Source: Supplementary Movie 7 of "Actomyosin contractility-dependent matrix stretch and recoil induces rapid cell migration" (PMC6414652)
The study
The authors film single cells, mainly NIH3T3 mouse fibroblasts, migrating in synthetic fibre matrices of controlled alignment and stiffness, and ask how cells and the surrounding fibres affect each other during movement.

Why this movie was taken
To look at migration in a natural matrix, type I collagen, rather than the synthetic fibres. NIH3T3 cells stably expressing Lifeact-GFP (F-actin, shown magenta) are embedded in 1.0 mg/mL collagen hydrogels labelled with Alexa 555 (cyan). No drug treatment is mentioned. Confocal fluorescence time-lapse, 10x, more than 200 µm from glass or PDMS boundaries. Gels were crosslinked at 37 °C or 21 °C; the two conditions probably play one after the other, in that order, but this is inferred from the caption and the look of the gel. A clock is printed top left (00:00 in the first frame, 00:40 in the last); its units are not stated and it probably restarts between clips. White arrows, added by the authors, mark Lifeact-GFP puncta. Scale bar 50 µm; its drawn length differs between clips.

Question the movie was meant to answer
How do fibroblasts embedded in collagen move, and what happens to the surrounding matrix and to the cell's actin as they do?

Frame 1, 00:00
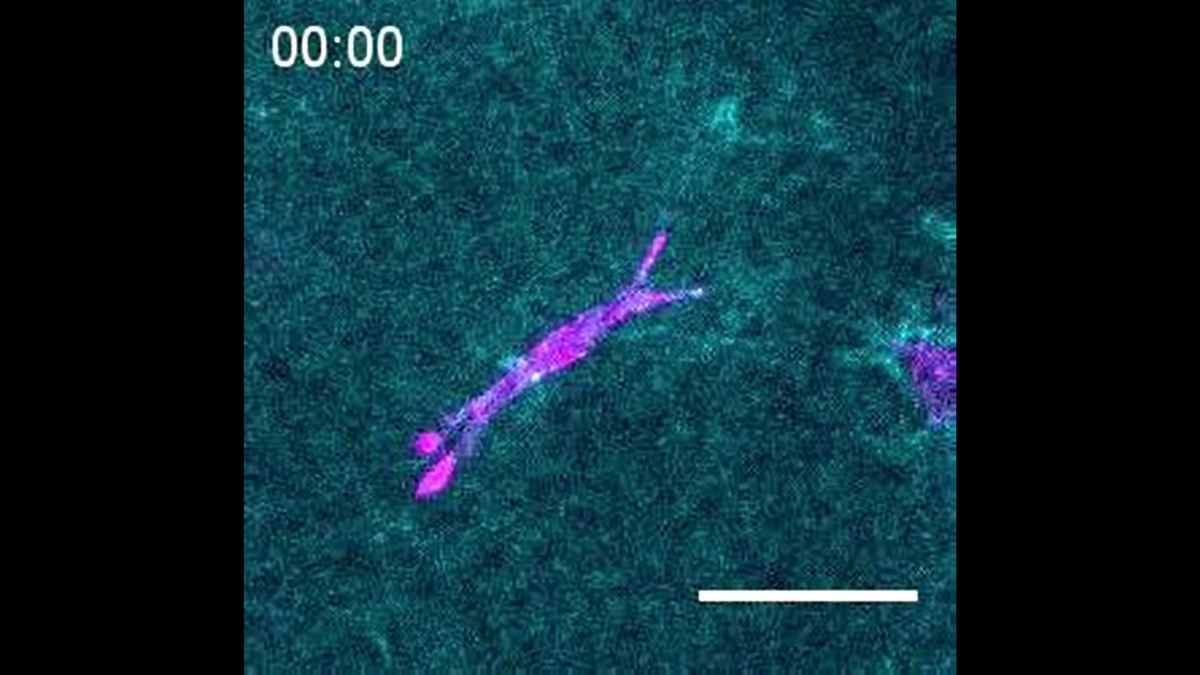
A fibroblast embedded in type I collagen moves by pushing out actin-driven protrusions, gripping fibrils through integrins, and pulling on them with actomyosin. The fibrils are both foothold and obstacle: they can bend, slide, be drawn together and recoil when a grip fails. The movie asks how this exchange of force moves the cell, and what it does to the collagen and the cell's actin, which Lifeact-GFP reports.

Here the NIH3T3 cell is a spindle about 80 µm long, a shape typical of fibroblasts held in 3D by adhesions at their ends. It forks at both poles. One pole carries two slender protrusions, while the other ends in two compact tips where Lifeact-GFP is strongest, so F-actin is probably concentrated there, although a thicker or rounded tip would also look brighter. A single frame cannot say which pole leads or whether the tips are extending or retracting.

The collagen is a fine, fairly even mesh with few resolvable fibres, consistent with the warmer gelation. Denser patches lie along the cell's flanks, beyond its slender protrusions and around a neighbouring cell. This suggests that the cells have already pulled collagen inward, though uneven gelation could also explain some patches. Displacement of the mesh over time will be the better test.

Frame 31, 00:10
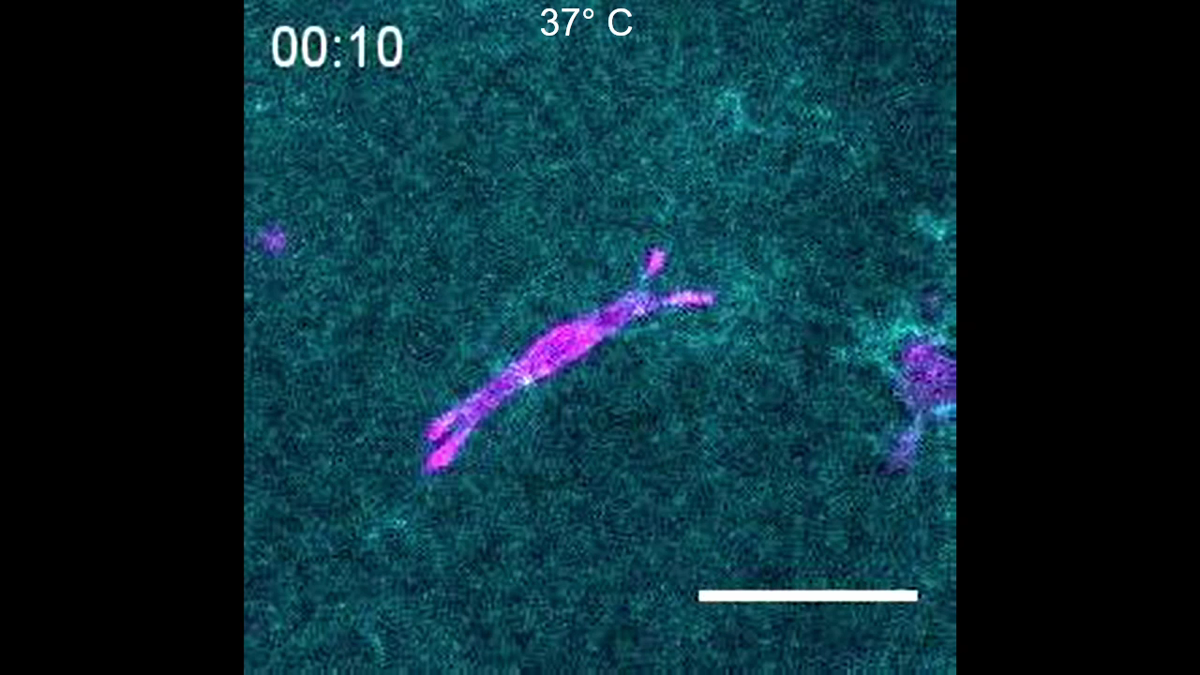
The fibroblast is shifting its grip at both poles rather than moving as a whole. At the compact pole both tips draw in by roughly 4–6 µm and their arms shorten and thicken, as expected if actomyosin pulls in a weakly held end. At the opposite pole, one slender protrusion retracts about 4 µm to an actin-rich knob on a faint stalk, while its sister extends about 3 µm and gains Lifeact-GFP signal. This suggests that the cell is choosing between two branches, with actin assembly favouring one, although tilting through the focal plane could mimic some of this. The cell body barely moves, so direction is not yet settled.

The diffuse collagen band beyond the retracting branch fades, and the dense patch at its far end lies slightly farther away. Probably tension on those fibrils has eased, but a small focus change is possible. The neighbouring cell now shows a new process. The label confirms the 37 °C gel.

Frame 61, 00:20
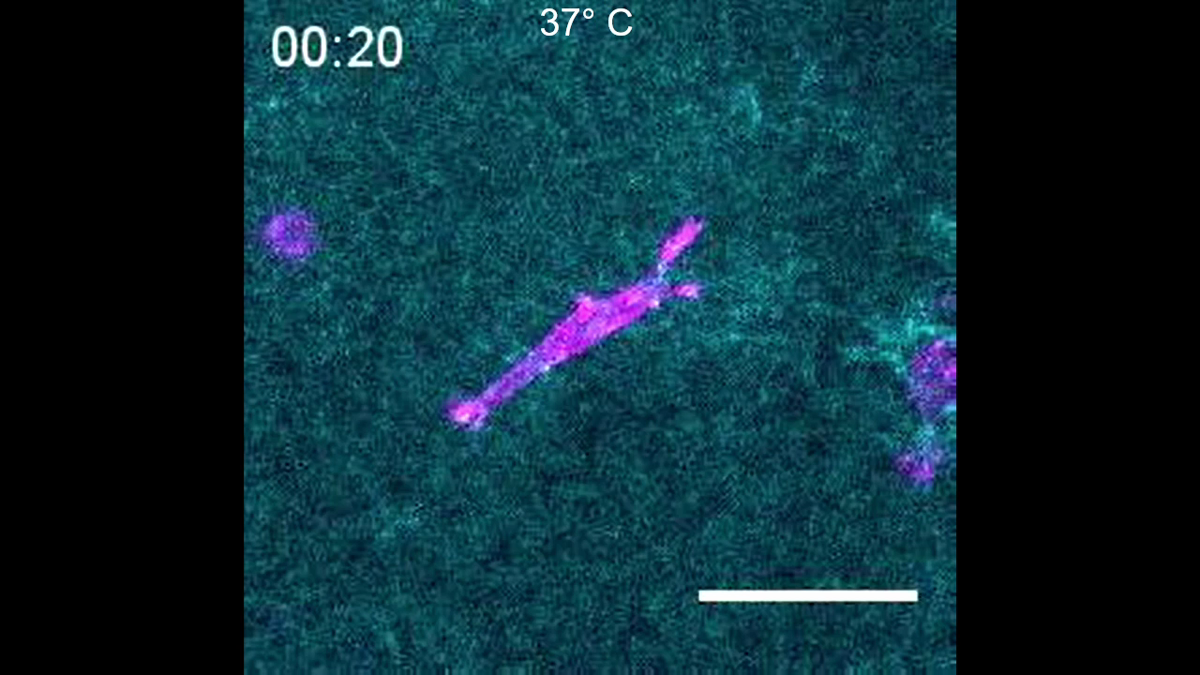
The fibroblast is now polarising toward its forked pole and drawing in the opposite end. At the compact pole the two tips have become a single actin-rich knob on a narrow stalk, with the longer arm pulling in by roughly 9 µm relative to the gel. Probably actomyosin contraction has overcome its grip on the collagen. At the forked pole the branches swap roles: the knobbed one extends about 8 µm and fills with Lifeact-GFP signal, while its sister shortens by about 6 µm. So the preference I inferred earlier was temporary, and the branches seem to be competing probes. The thick part of the cell has also moved up to the fork base, with a small actin-rich bulge on its flank, as if contents are flowing forward.

The collagen patches and other cells all shift about 3 µm the same way, so I discount that as drift. Once it is removed, the gel beyond the retracting pole has eased outward by less than 1 µm, and the gel beyond the two poles lies only about 1 µm farther apart. The lost grip therefore released little stored strain.

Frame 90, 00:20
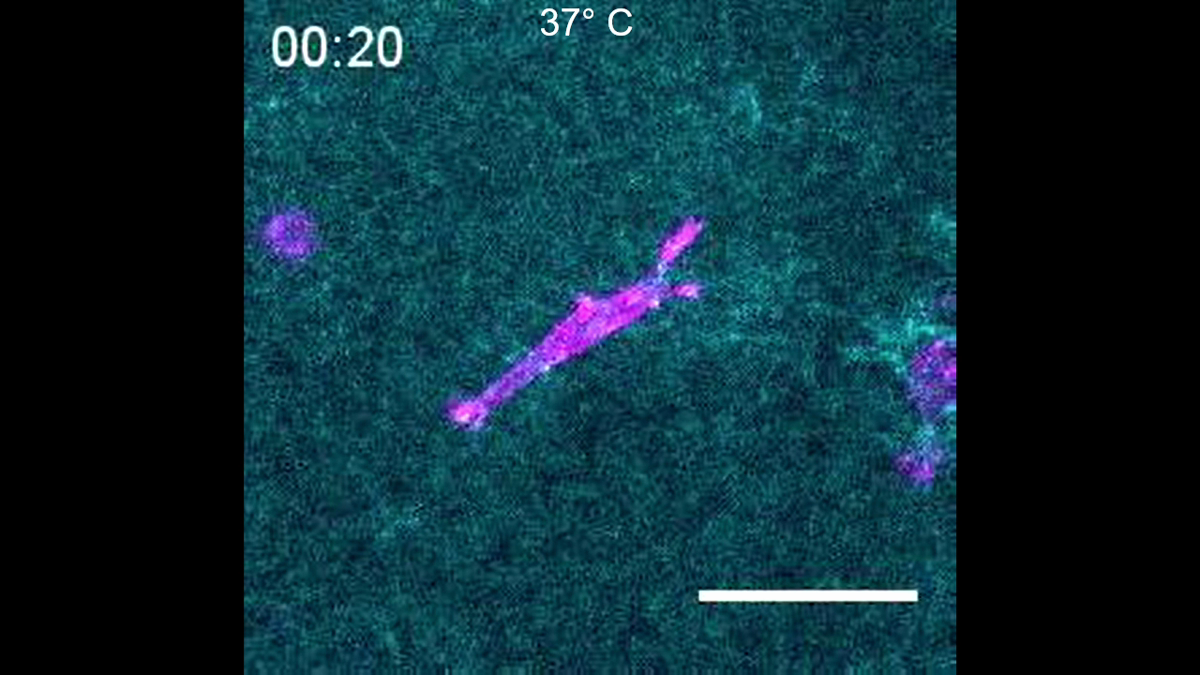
The fibroblast shows no new behaviour here: the clock stays at 00:20, and the cell outline, Lifeact-GFP pattern and collagen mesh are unchanged. This is the same recorded time point held on screen, so the stillness does not mean that the cell has paused, gripped firmly or come into balance with the gel. It also means the branch swap and the drawing-in of the compact pole were each seen only as before and after, so whether they were gradual or sudden, and which came first, is unknown.

The held view does show that the longer branch joins the body through a narrow neck with little Lifeact-GFP, while its outer part is bright. Probably the protrusion's F-actin is concentrated beyond a constriction in the mesh, though a neck that is thin or tilted out of focus would look the same.

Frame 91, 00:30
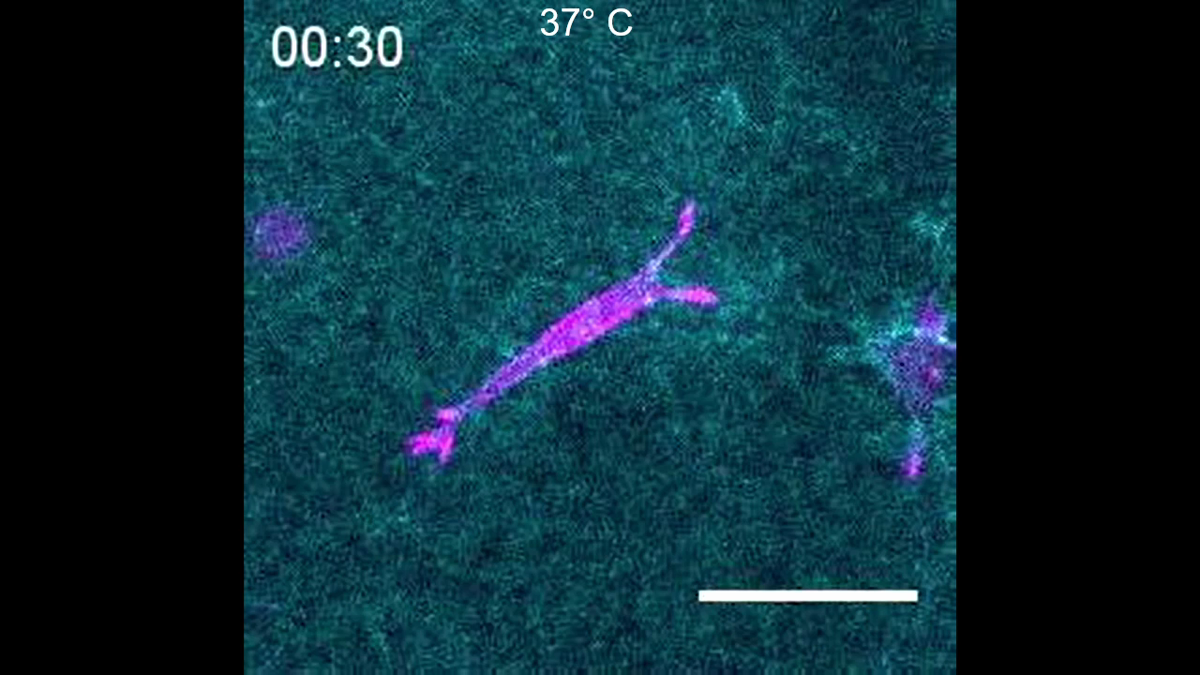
The fibroblast is now lengthening at both ends, from about 75 to 88 µm, so my reading that it had polarised toward the forked pole was premature. The compact pole, which had been drawing in, regrows about 10 µm beyond its knob after allowing for drift of roughly 3 µm, and splits into two Lifeact-GFP-rich prongs. An actin-rich spot stays near the old knob, so that end had probably kept some hold on the collagen and restarted actin assembly there.

At the other pole both branches extend, by about 5 and 7 µm, with the previously shortened one gaining signal. The longer one thins to a faint stalk with F-actin at its tip, and the flank bulge is gone. The body stays almost in place.

The collagen is now being hauled in. The gel beyond the compact pole and the gel beyond the fork each move about 1 µm toward the cell once drift is removed, so they lie roughly 2 µm closer together. The shortening runs mainly along the cell's length and hardly across it, as expected if both poles grip fibrils and actomyosin pulls them inward. Opposed pulls would also explain why the body does not advance.

The neighbour turns angular with opposed processes and bright collagen along its edges, so it may add to the pull on its side.

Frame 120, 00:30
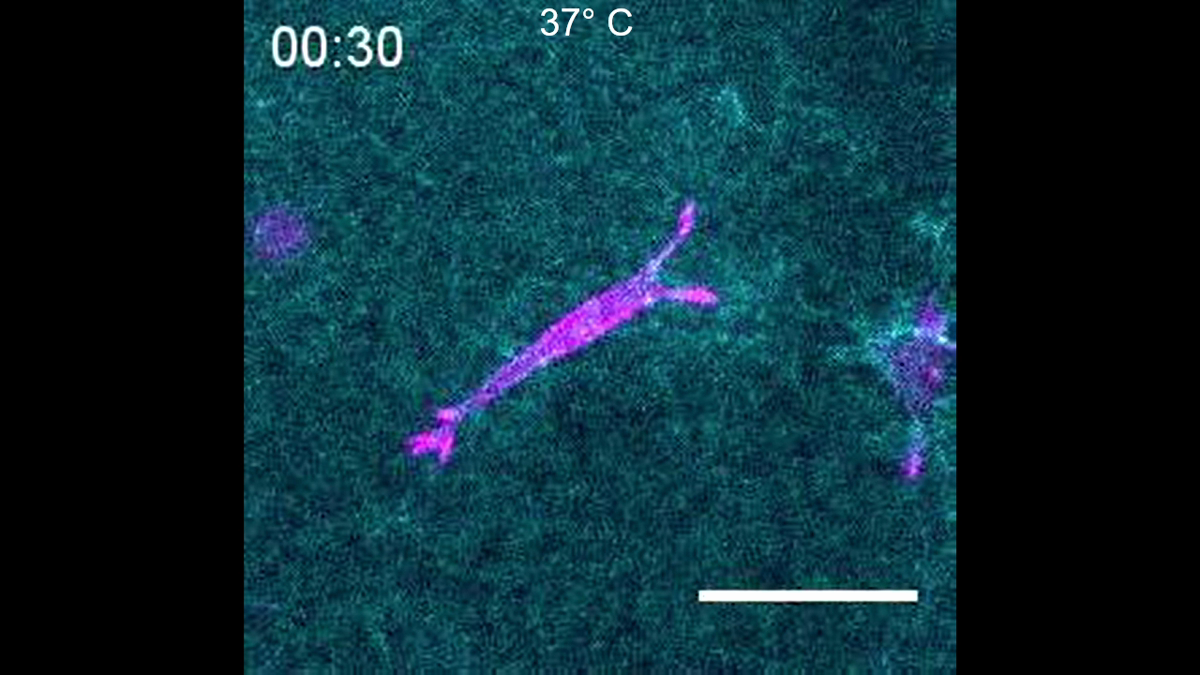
The fibroblast shows no new behaviour here, because this is the same time point held on screen: the clock stays at 00:30 and the cell, its Lifeact-GFP pattern and the mesh are unchanged. The stillness therefore says nothing about whether the protrusions have stalled or gripped. The gel has been drawn in beyond both poles, so both have pulled, but with only before-and-after positions they may have done so in turn rather than at the same moment.

The held view does show Lifeact-GFP concentrated at the tips of both branches and in the prongs of the opposite pole, so neither end yet looks like a settled, actin-poor rear. A faint collagen haze lies just beyond the shorter branch, while the brightest collagen hugs the neighbour's upper edge and the corner facing this cell. No continuous dense band joins the two cells, so dense packing of fibrils is still local to each cell even though the gel between them has moved as a whole.

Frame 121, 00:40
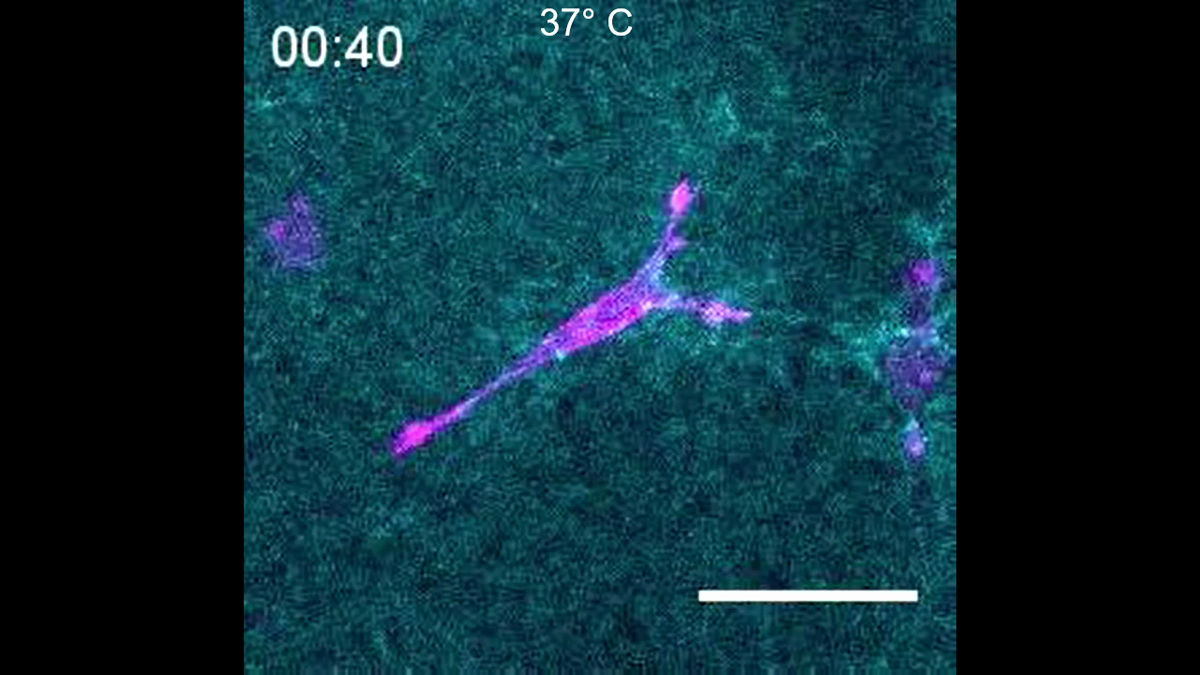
The fibroblast is stretching further between its poles while winding more collagen in toward itself, still without committing to a direction. At the compact pole, the two prongs give way to a single Lifeact-GFP-rich tip about 4 µm farther out, on a longer, thinner stalk, so that regrowth was not a brief flare. Both opposite branches also extend, by about 5 µm and, for the one facing the neighbour, 8 µm. F-actin again concentrates at the ends, and a small bud appears behind the longer branch's knob. The thick body shifts only about 3 µm toward the fork, probably contents moving within the cell as the stalk narrows.

The gel beyond the compact pole moves about 1 µm inward and the gel beyond the fork about 1.5–2 µm, which brings the two sides a further 2–3 µm closer. The cell is lengthening while the matrix along its axis shortens, so it is pulling on what it grips as it extends, and elastic strain is probably building up. Collagen signal also rises in the fork's crotch, consistent with fibrils drawn together there.

Between the two cells the gel moves toward this fibroblast, and a faint, patchy trail runs from the branch toward the neighbour. The neighbour lengthens one process and shortens its opposite one, so uneven probing is not peculiar to this cell.

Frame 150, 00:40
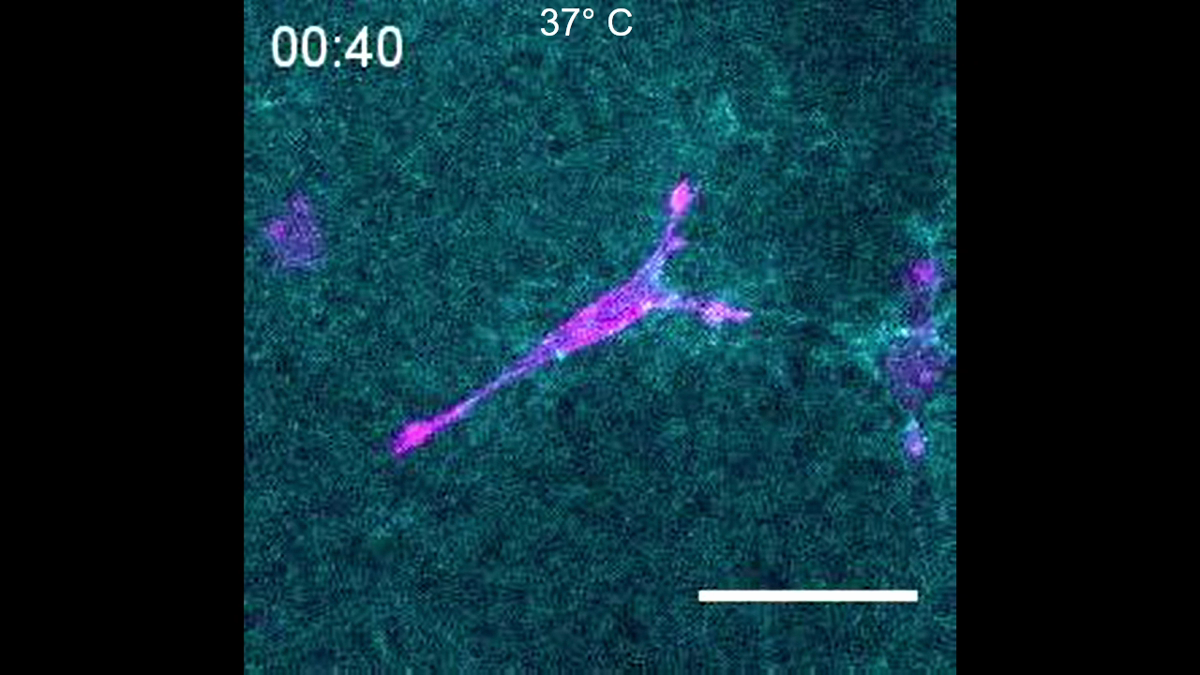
The fibroblast shows no new behaviour here, because the same time point is being held on screen: the clock stays at 00:40 and the cells, Lifeact-GFP pattern and collagen are unchanged. The stillness therefore does not mean that the stretched cell has reached a balance of tension. The lengthening at both poles is still known only from before-and-after positions.

The held view does show that F-actin and dense collagen are not found in the same places. The compact pole's tip is among the most Lifeact-GFP-rich parts of the cell, yet the mesh around it looks no denser than elsewhere, whereas collagen signal is raised in the fork's crotch and along the inner parts of the branches. The mesh beyond the tip has nevertheless been drawn toward the cell, so that tip probably grips as well as assembles actin, and a pull can move this fine gel without visibly packing it. The trail toward the neighbour starts just beyond the facing branch's tip and stays faint and broken, so a direct fibre link between the cells remains a guess.

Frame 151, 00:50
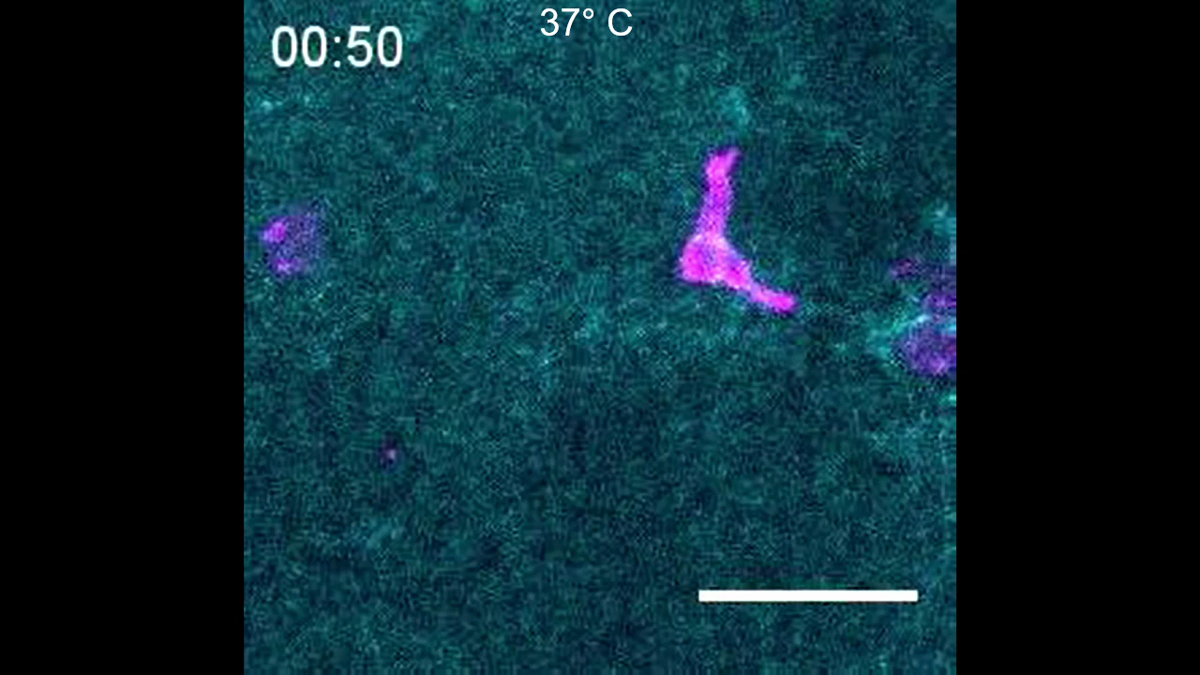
The fibroblast has lost its hold at the compact pole and shortened toward its forked pole, making that pole the front, while the collagen springs back. The long tail is gone and the trailing edge now lies about 75 µm ahead of the old tip. The body advances roughly 26 µm, while the two front branches gain only about 10–12 µm, so most of the movement is the rear catching up.

The gel recoils away from the cell at both ends, about 3 µm outward beyond the lost tail and 2.5–3 µm beyond the front. The two sides separate by 5–6 µm, reversing the inward shift built up over the two previous intervals. The expansion runs along the cell's former length, with slight narrowing across it, so drift or refocusing cannot explain it. The cell had therefore stored elastic strain in the matrix while it lengthened, and gave it back when the rear attachment, or the tail itself, failed. Part of the front's gain is the gel carrying it outward.

A small Lifeact-GFP spot remains where the rear was anchored, probably a fragment torn off still gripping collagen, though a thin out-of-focus tether is possible. The shortened cell is thicker and brighter, consistent with its actin being packed into less length. Collagen signal in the fork's crotch and on the old flank fades, as expected of relaxed fibrils. The recoil itself fell between time points.

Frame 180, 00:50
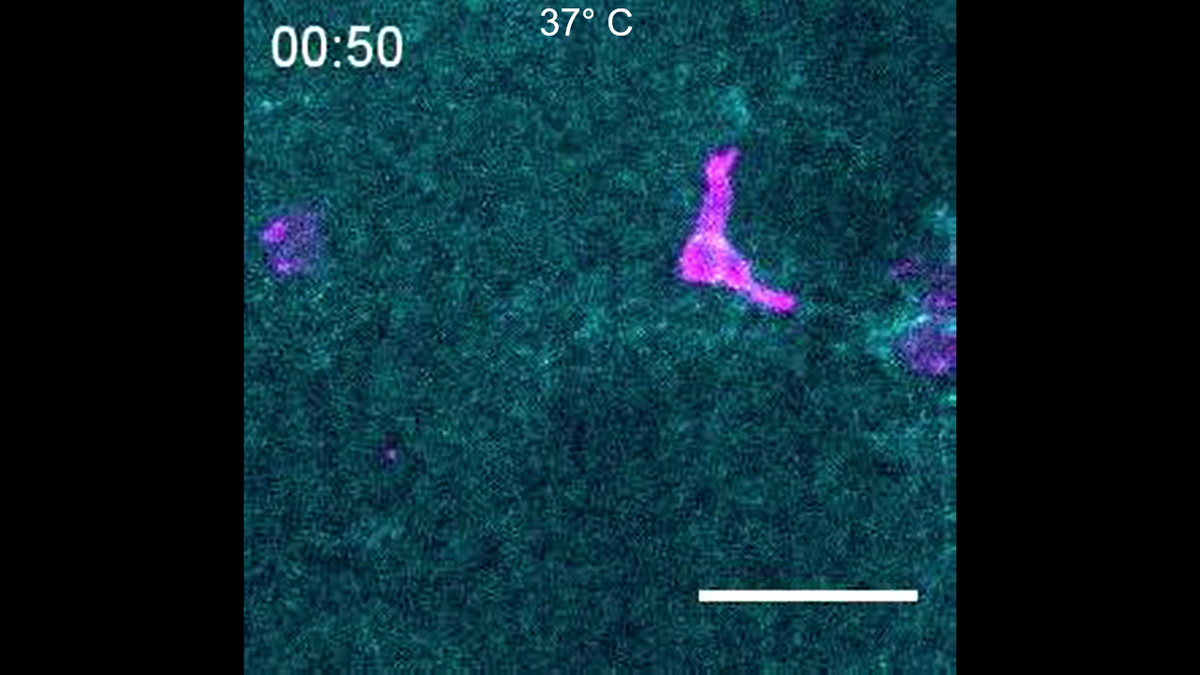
The fibroblast shows no new behaviour here, because the same recorded time point is being held: the clock stays at 00:50, and the cell, its Lifeact-GFP pattern and the mesh are unchanged. The stillness does not show that the cell rests after losing its rear, or that the gel has finished relaxing. One recoil or several slips between time points would also give the same before-and-after.

The held view shows the cell bent into a V, with its thick body at the apex and an actin-rich branch on each side. If the branches alone held it under tension, the body should be drawn toward the line between their tips, so the surrounding mesh or adhesions beneath the body probably still restrain it. No Lifeact-GFP bridges the roughly 80 µm to the spot left behind, which favours a detached fragment over a tether in this plane. Nor does collagen show a resolvable empty track along the vacated path, though a narrow one could be missed at 10x.

